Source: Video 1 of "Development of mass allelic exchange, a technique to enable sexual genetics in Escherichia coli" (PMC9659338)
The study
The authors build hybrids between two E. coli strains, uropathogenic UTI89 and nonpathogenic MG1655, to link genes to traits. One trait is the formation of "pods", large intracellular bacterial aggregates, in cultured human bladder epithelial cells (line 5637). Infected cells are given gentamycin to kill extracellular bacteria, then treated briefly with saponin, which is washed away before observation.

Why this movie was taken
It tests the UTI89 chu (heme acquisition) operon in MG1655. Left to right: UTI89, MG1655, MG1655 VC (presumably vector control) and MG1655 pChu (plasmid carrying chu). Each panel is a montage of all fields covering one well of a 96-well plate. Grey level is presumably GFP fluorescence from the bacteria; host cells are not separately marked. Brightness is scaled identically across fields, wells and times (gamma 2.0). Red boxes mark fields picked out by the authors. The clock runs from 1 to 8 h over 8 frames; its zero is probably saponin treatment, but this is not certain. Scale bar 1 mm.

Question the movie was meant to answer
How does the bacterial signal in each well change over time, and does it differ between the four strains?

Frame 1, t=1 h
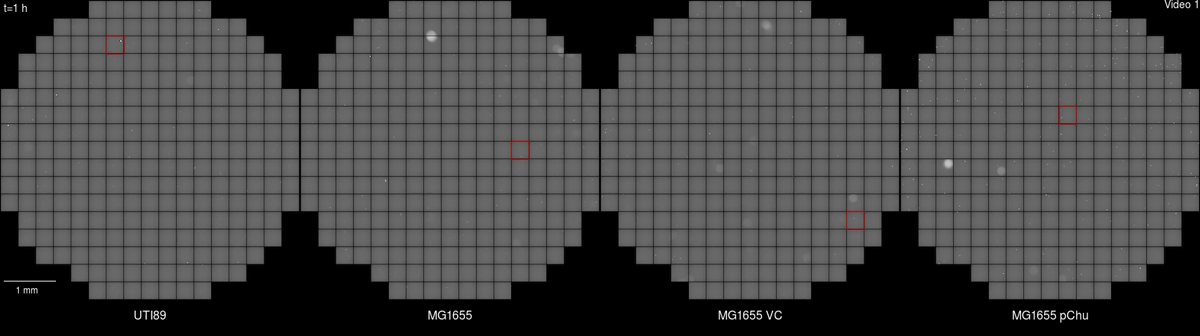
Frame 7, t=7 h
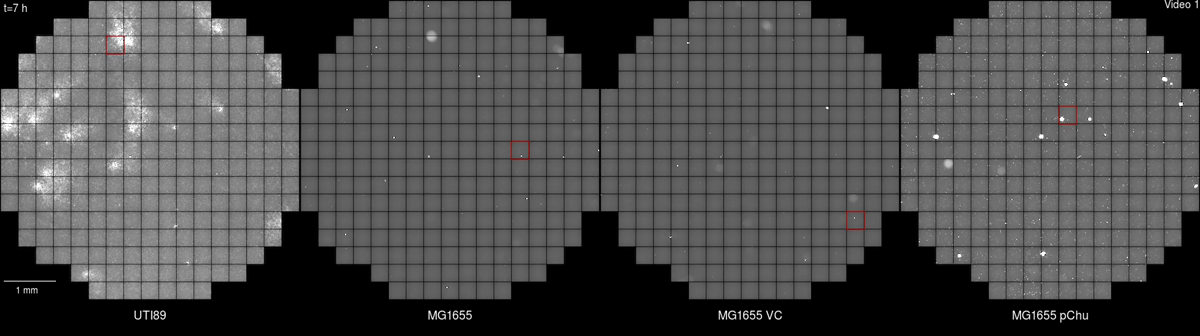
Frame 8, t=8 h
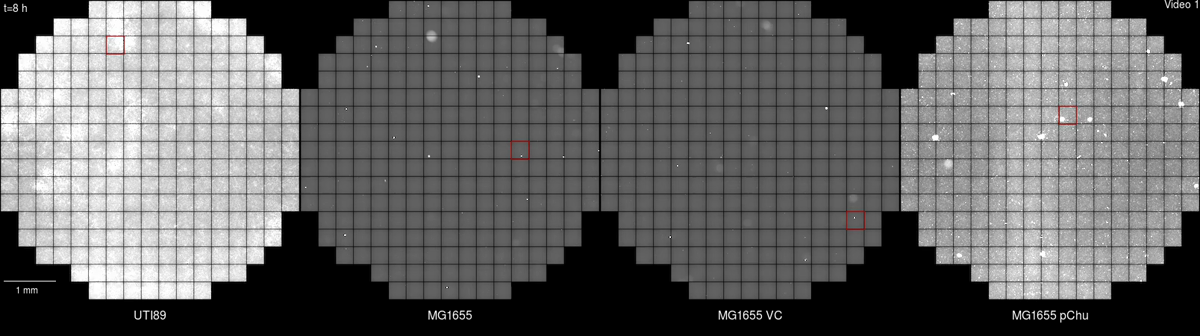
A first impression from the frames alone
PChu haze rises faster than the pods and is not centred on them. The pChu background is faint at 7 h and strong at 8 h; the notes estimate a five- to sevenfold rise, against three- to fourfold for UTI89. Division alone would need a doubling time of roughly 21–26 min, near the fast limit for E. coli in rich medium. The haze is almost as strong far from pods as near them. It may be a separate extracellular population for which chu or residual drug loss matters, or growth plus well-mixed release. If it is extracellular, chu's benefit in this well is not only intracellular.

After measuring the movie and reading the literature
Late glow between pods: probably growth outside cells
In the one chu-carrying MG1655 well filmed, an even glow fills the space between the bacterial clumps and rises about five- to sevenfold in the last hour, faster than the clumps enlarge but no faster than in the UTI89 well at the same glow level, so it is probably ordinary growth of bacteria in drug-free medium, with their origin and any help from chu untested.

What cannot be settled comes first: nothing here shows whether the haze is live bacteria outside cells, where they came from, or whether chu helps them. That needs an outside-only stain, counts from the medium, host-free growth and continuous gentamicin, none of which is in the movies or figures I opened.

What is seen: the single pChu well stays dark between pods until about 6 h, then brightens everywhere. With MG1655 and vector wells as background, haze rises 6.8-fold from 7 to 8 h, or 4.8- to 5.4-fold under other readings of the grey scale, a doubling in 22-26 minutes. Five tracked pods about double in area per hour, roughly threefold in volume if round; saturated cores could hide more. Around eight pods the haze is no stronger than around random points at 8 h, and slightly weaker at 7 h, whereas UTI89 pods show haloes. The observation holds.

The comparison with UTI89 does not. At the same haze level, an hour earlier, UTI89 rose 7.3-fold. pChu lags; it is not faster.

Six of nine wells in the two movies become hazy, and bright objects come first in all six. MG1655 and vector, with no growing pods, stay dark. Gentamicin is removed before saponin, and Fig. S6E shows pods shedding particles before fields fill. I therefore favour escape, mixing and ordinary growth, at about 70%.

Some measurements cut against this. There is no halo at 7 h. Pod area is a poor predictor: pChu turned hazy with about 21 thousand square micrometres of bright area, VK9-57-11 with about 42, yet UTI89 without chu showed no upturn at 35-132 and turned only at 12 h, and VK9-57-11 without chu showed none by 12 h although one object was dispersing. So both chu-minus wells with growing objects haze late or not at all. Their pods also disperse later, which could be the whole reason; slower growth outside cells without chu is the other. In UTI89 without chu, specks do multiply after shedding, 305 to 501 to 1019, so growth without chu occurs, but its rate is near noise.

The paper shows the haze in Fig. S6A and E without discussing it in the passages read. Its counts use WGA-outlined objects fixed at 4-6 h, mostly before this haze. The nearest opened paper, PMC8354636, already describes shedding and extracellular regrowth after antibiotic removal. What remains new is small: the rate in one MG1655 pChu well and the chu-minus lag, both worth a host-free growth curve.

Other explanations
(a) Separate extracellular survivors of gentamicin, unrelated to pods (about 18%). For: no halo; more specks in pChu at 1 h (103 against 21-38). Against: MG1655 and VC stay dark, though they may simply have fewer survivors; most early specks do not grow in place, though a few, or free swimmers, could be the seed.
(b) chu speeds growth in the medium (about 30% as a contributor, compatible with either origin). For: both chu-minus wells with growing bright objects (2 of 2) haze late or not at all at pod areas where chu-plus wells haze. Against: once UTI89 dChu sheds, its haze rises 2.1x then 3.0x (10-12 h, signal 0.002-0.013, near noise) and its specks rise 266, 305, 501, 1019 at 9-12 h, so chu-minus bacteria do increase; its pods disperse later. Not separable here.
(c) Freed GFP from lysis (about 7%). For: much haze is smooth. Against: the steep rise outruns pods and specks increase with it.
(d) Display or acquisition artefact (under 3%). Against: control wells stay flat; three grey-scale readings give 4.8-6.8x. Scan order might contribute to the 8 h band, not the well-wide rise.

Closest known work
NEAREST, PMC8354636 (opened): bladder-chip time-lapse in which intracellular communities shed bacteria that repopulate the extracellular niche after antibiotic removal. Same: intracellular growth, shedding and regrowth in drug-free medium, including chips with 5637 cells. Differs: flow removes planktonic signal, UPEC only, no chu or K-12. Left as new: only the measured well-wide rise for MG1655 pChu, and the weaker, later haze of chu-minus wells.
PMC3965547 (opened): low gentamicin retained in long incubations to prevent extracellular UPEC growth; explains why removal permits haze. No haze imaging.
PMC9233674 (opened): colonies rupture bladder cells, and released UTI89 grow; focus on filaments.
PMC5844997 (opened): 22.4 min mean doubling in patient urine; different setting.
PMC3660397 (opened): ChuA/ShuA essential for using heme iron; makes a chu benefit outside cells plausible, untested in this assay.
PMC12241658 (abstract only): ChuA extracts heme from haemoglobin.

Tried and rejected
Rejected: pChu haze rises faster than UTI89 haze (matched level). Rejected: dependence on gamma reading. Withdrawn from my first draft: that VK dChu lacks growing pods, and that every well with growing pods hazed; its objects grow and one disperses. It had also been used as the reference well, which was circular, so I repeated the onset test without a reference. Inconclusive: growth rate of chu-minus haze (near noise); near-pod speck excess (6 and 18 specks). Unusable: bright-area counts once haze crosses the threshold (UTI89 and pChu at 8 h). A search for E. coli growth in RPMI with serum found nothing relevant.

